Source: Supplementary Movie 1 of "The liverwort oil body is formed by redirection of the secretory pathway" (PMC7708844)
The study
The authors examine how the oil body, a membrane-bounded organelle found only in liverworts and unrelated to the lipid bodies of seeds, forms in Marchantia polymorpha, and what it does. They use tagged membrane-trafficking proteins, electron microscopy and mutants.

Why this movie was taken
It is part of characterising the oil body membrane. It shows one oil body cell in a living thallus expressing clathrin light chain tagged with Citrine (MpCLC1-Citrine, green), which marks clathrin coats; blue is chlorophyll autofluorescence. The paper's confocal imaging of oil bodies used five-day-old thalli and a 63× oil lens. Single panel, 20 frames; the printed clock runs from 0 min 00 s to 2 min 32 s, about 8 s per frame, played at 32× real time. Scale bar 5 µm. No label in the frames identifies the oil body or the cell edge.

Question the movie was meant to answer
Where is the clathrin signal in an oil body cell, and does it change over time, including at the oil body membrane?

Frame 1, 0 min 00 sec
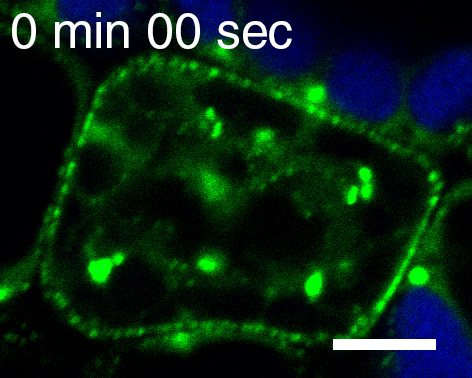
Clathrin in this oil body cell is divided among several pools. Clathrin light chain binds the heavy chains of triskelia, which assemble into coats that pinch vesicles from membranes. In other plant cells these coats drive endocytosis at the plasma membrane and sorting at the trans-Golgi network (TGN), and coats at the plasma membrane typically last tens of seconds.

MpCLC1-Citrine beads the cell periphery with closely spaced foci, as expected of endocytic sites along the plasma membrane, although a neighbour's membrane may contribute where the cells abut. Larger, brighter bodies inside, some clustered, are probably TGN. The fainter haze suggests unassembled clathrin in cytoplasm squeezed between dark, clathrin-poor compartments. Chloroplasts are visible only in neighbouring cells in this plane.

The oil body is a membrane-bounded store of terpenoids and other compounds, so its lumen should exclude clathrin. The large dark central region is a candidate, and a short row of weak foci along its upper border could be coats on the oil body membrane; vacuoles could look similar, and the foci could lie in adjacent cytoplasm. The movie tests whether such foci stay on that boundary and turn over, as coats recycling membrane would. One frame shows where clathrin is, not whether it is budding vesicles.

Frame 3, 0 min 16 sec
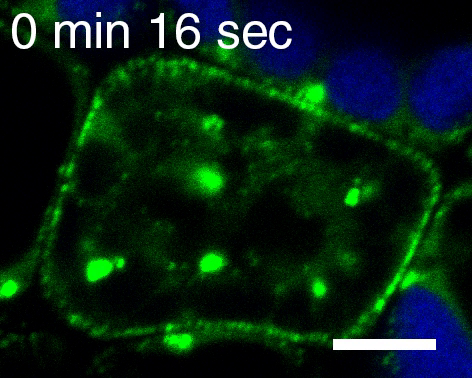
The clathrin-bearing compartments inside the cell rearrange within seconds, while the cell outline and the large dark compartment hold their places. Of the cluster of three probable TGN bodies, one stays bright while the others fade or leave; a body above the dark compartment dims by 8 s, and the diffuse patch to its left condenses into a bright body by 16 s. Because some brighten as others fade, bleaching cannot explain this; the bodies are probably moving through the thin optical section, as actin-driven TGN does in Arabidopsis (PMC7012609), though clathrin gain or loss is also possible. The upper pair becomes a ring about 1 µm across at 8 s, perhaps coats around the rim of a TGN cisterna seen face-on.

Many plasma membrane foci keep their places from one frame to the next, as coats lasting longer than the 8 s interval should. The row bordering the dark compartment thins by 8 s and blurs by 16 s. An isolated focus at that compartment's upper right corner is clear at 0 and 8 s and dimmer at 16 s. Short-lived coats on a possible oil body membrane would do this, but cytoplasm shifting past could also explain the row.

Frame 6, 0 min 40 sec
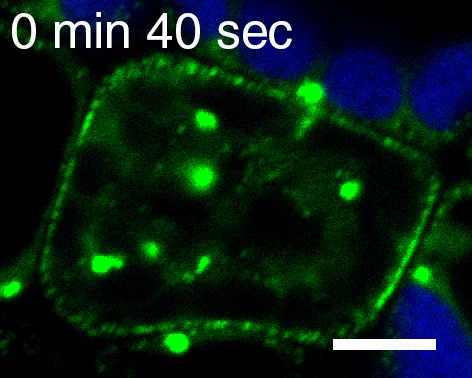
The clathrin-bearing bodies keep rearranging, while one weak focus behaves like a coat at a fixed membrane site. The focus at the upper right corner of the large dark compartment, bright at 0 and 8 s, stays dim through 24 s and then brightens again by 40 s, within about 0.2 µm of its earlier place. Returning to one spot on the boundary argues against a freely drifting vesicle and would suit clathrin reassembling there, though a fixed structure tilting in and out of the section could look alike, and the compartment could still be a vacuole. A pair of weak foci to the lower left of the upper TGN candidate also keeps nearly constant positions from 16 to 32 s.

The ring-like TGN candidate fills into a compact body and the pair at the right rounds up, so the ring probably reflected orientation or depth rather than a fixed clathrin-coated rim. The lower right body fades by 32 s, the lower central one narrows, and another appears nearby at 40 s, consistent with movement through the optical section. From 24 s a clathrin-bearing strand, almost 2 µm long, sharpens inward from the upper periphery, probably cytoplasm or TGN membrane between two dark compartments. Plasma membrane foci persist as a population.

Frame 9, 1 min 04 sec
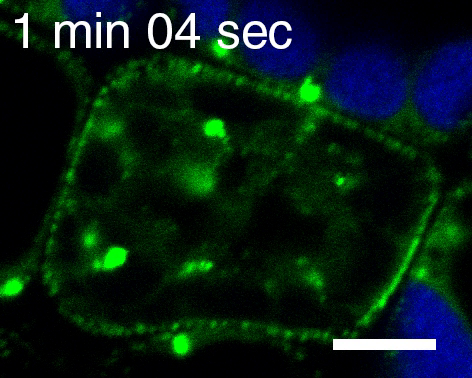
The clathrin site at the corner of the large dark compartment fluctuates rather than vanishing: its focus dims by 48 s but stays faintly visible against the haze at 56 and 64 s. Because the same spot was bright at the start, dim by 24 s and bright again at 40 s, this is a second rise and fall. That would suit repeated coat assembly and loss at one place, though small shifts in depth would look the same, and the compartment's identity is still unproven. The pair of weak foci to the lower left of the upper TGN body is again in its earlier place at 48 and 56 s.

The probable TGN bodies continue to move. The central one broadens as it dims within 8 s, which fits drifting out of focus better than simple loss of clathrin. The small body near the lower left disappears while another emerges beside the plasma membrane. The right-hand body shrinks abruptly after 56 s. The lower central foci become a string about 1.5 µm long, perhaps a TGN sheet seen edge-on.

The inward strand now looks beaded and longer. A thin clathrin-bearing line and a few puncta edge a small dark compartment below the upper TGN body; coats there or squeezed cytoplasm could produce these. Plasma membrane foci persist.

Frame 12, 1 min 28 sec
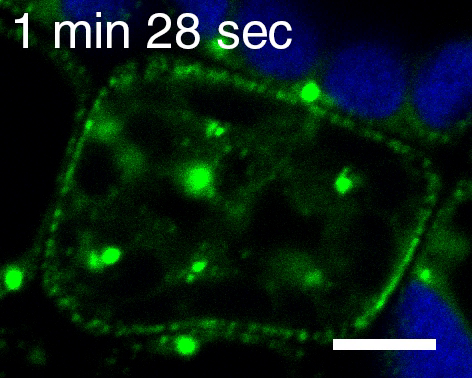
Several weak clathrin foci hold fixed positions beside the dark compartments while the probable TGN bodies change shape and depth. Two puncta on the upper rim of the small dark compartment stay within about 0.2 µm from 64 to 88 s, and a focus near the large compartment's lower left edge persists from 64 s at the spot where one showed at 8 and 40 s. Such fixed sites favour structures attached to a membrane over vesicles drifting freely, though they do not identify that membrane. By 1 min 28 s a thin, faint clathrin line nearly 3 µm long runs along the large compartment's upper left border, either a tilted membrane bearing clathrin or squeezed cytoplasm; no continuous coat encircles it.

The central body, broad and dim until 1 min 12 s, regains a bright core in nearly the same spot, strengthening the case that it had drifted out of focus rather than lost its clathrin. Meanwhile the upper body elongates, then resolves into small puncta and dims. This could be a TGN breaking up, clathrin leaving it, or one cluster seen at another depth; the opposite changes rule out a simple focus shift of the whole cell. The lower central string bends into an oblique rod and shortens to two puncta, as a reorienting sheet might. The inward strand loses its beaded outer part. Plasma membrane foci persist.

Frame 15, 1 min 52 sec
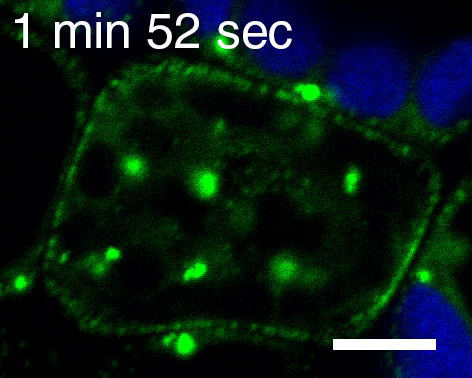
Weak clathrin foci between the dark compartments continue to occupy sites seen earlier, though not all at once. The site at the large compartment's upper right corner brightens a third time at 1 min 36 s and then dims, whereas the focus near its lower left edge is last seen at 1 min 36 s after at least 32 s in view. Puncta remain at the small dark compartment's upper rim and along the large one's upper border. Clathrin turning over at fixed membrane sites, perhaps on the oil body, would explain this, but depth changes could make fixed structures flicker too. The diffuse inward strand condenses into a rounded patch just inside the upper periphery by 1 min 52 s.

Among the probable TGN bodies, haze beside the left dark compartment condenses over 24 s into a compact body. A second, fainter one rounds up between the central body and the large dark compartment. The lower right one spreads into haze, then regains a core at its other side, while the upper puncta shrink to one weak spot. Such opposite changes again favour independent movement through the section. The lower central puncta become a rod, then a compact body, as a turning cisterna might. Plasma membrane foci persist but look less distinctly beaded along the left side, possibly from a slight local focus change or fading of the label.

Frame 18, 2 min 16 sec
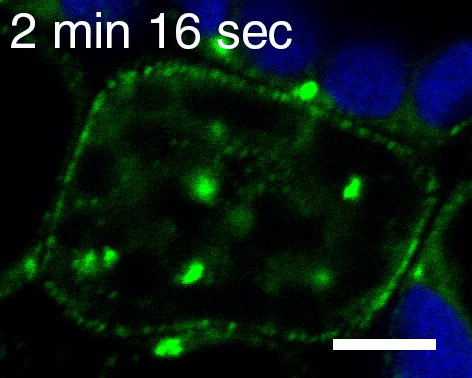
Individual clathrin puncta around the small dark compartment hold their places through these 24 s: two on its upper rim stay within about 0.3 µm in every frame, where puncta already lay before 1 min 28 s. This favours coated structures anchored to a membrane over a passing wisp of cytoplasm or free vesicles. The pair of weak foci farther left also reappears in its earlier place. By 2 min 16 s, new foci show as a pair below the left dark compartment and singly at the lower left edge of another. None forms a continuous rim, but discrete coats on a membrane would not, so an oil body membrane pool is plausible; without a marker it remains unproven.

The probable TGN bodies split into steady and changing ones. The central, lower central and right-hand bodies stay, and the diffuse one between the central body and the large compartment slowly brightens. By contrast, the lower right one loses its bright core within 8 s and the one beside the left dark compartment blurs, then nearly vanishes, as if leaving the section. The lower left body briefly looks two-lobed, then separates from its neighbour, consistent with TGN remodelling or rotation.

Plasma membrane foci persist. Where a dark wall gap separates this cell's signal from its neighbour's, clathrin clearly lines its own membrane.

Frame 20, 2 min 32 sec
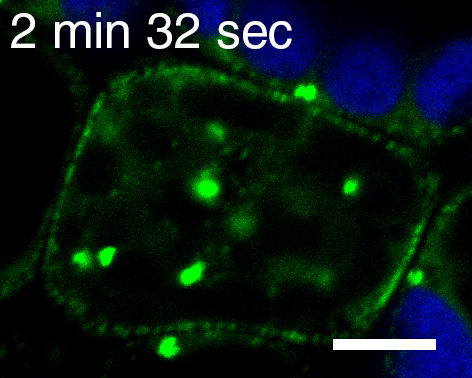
The weak clathrin foci divide into brief ones and long-lived sites. The pair below the left dark compartment and the single focus at the lower left edge of another are both gone by 2 min 24 s, as quick uncoating or vesicles crossing the thin section would produce. The two puncta on the small dark compartment's upper rim remain, close to where puncta lay more than a minute earlier, and one of the pair farther left stays as well. Structures anchored at a membrane explain these better than freely moving vesicles.

The probable TGN bodies remain bright. The lower left body condenses and its neighbour brightens, leaving two separate compact bodies, and the once diffuse body beside the large dark compartment is now rounded and bright, while the right-hand one shrinks and the lower right one fades into haze. In the cell to the left, one body sharpens at 2 min 24 s and vanishes 8 s later, showing how fast these structures can leave view.

Plasma membrane foci persist, though blurred at the upper left; gradual fading of the label by about a third since the start, probably bleaching, also weakens them. Over the whole movie, clathrin stays mainly at the cell periphery and on mobile probable TGN, with sparse foci at recurring sites beside central dark compartments whose membrane remains unidentified.

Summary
Clathrin light chain reports where triskelia coat membranes that sort or internalise cargo. In this oil body cell, MpCLC1-Citrine keeps three distributions from 0 min 00 s to 2 min 32 s. Closely spaced foci line the plasma membrane, as expected of endocytic sites. Their pattern largely carries over from one frame to the next and, along two edges examined, is mostly replaced within about a minute, compatible with the 33-42 s lives of endocytic coats in Arabidopsis (PMC7012609), although focus shifts and noise also contribute. Brighter internal bodies, probably TGN, move and reshape independently: a pair becomes a ring by 8 s and a compact body by 40 s, then small puncta by 1 min 28 s. The central body blurs and regains its core by 1 min 28 s; a body condenses beside the left dark compartment by 1 min 52 s, then nearly vanishes, while another slowly brightens beside the large dark compartment. The third pool is haze and weak foci between dark compartments. Many of these foci recur at fixed sites: the one at the large compartment's corner is bright at 0-8 s, 40 s and 1 min 36 s, and puncta on the small compartment's upper rim recur from about 1 min to the end. The cell outline and main dark compartments largely hold. Overall label fades by about a third, probably from bleaching.

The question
The movie answers this partly. Clathrin's general location is clear in every frame: plasma membrane foci and bright, probable TGN bodies, with weaker signal in the intervening cytoplasm. Change over time is also clear for the internal bodies (0, 40, 88, 112 and 152 s), although movement through the optical section cannot be separated from coat assembly or loss. Weak foci border the central dark compartments throughout, and their fixed, recurring positions favour membrane-attached coats over drifting vesicles. The authors describe this movie as clathrin-coated vesicles forming at the oil body membrane, and these foci are the likeliest signal for that. The large compartment's lobed outline would suit the bumpy oil bodies known in this species (PMC9420845), but other dark compartments are lobed too. Without an oil body marker they could be vacuoles, no rim is continuously labelled, and budding itself is not resolved.

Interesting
First, weak foci return to the same sites, within about 0.2 µm, after dimming or disappearing. This could mean preferred places for repeated coat assembly, or lasting structures that drift slightly in depth. Confidence is high for the fixed sites and low for repeated assembly. Fast volume imaging with an oil body membrane marker such as MpSYP12B would separate these.

Second, weak foci are denser along the small and large central dark compartments than along most compartments near the cell edge, roughly two- to threefold in this plane, although the lower one comes close. Clathrin may favour one kind of membrane, perhaps the oil body's; confidence is low because haze and section tilt differ between places. A tonoplast marker beside an oil body marker would test it.

Third, clathrin bodies alternate between compact, two-lobed and rod-like forms, and the lower left one ends as two bodies. This could be TGN division or rotation; confidence is moderate for the shapes, low for division. Faster volume imaging with TGN and Golgi markers would decide.

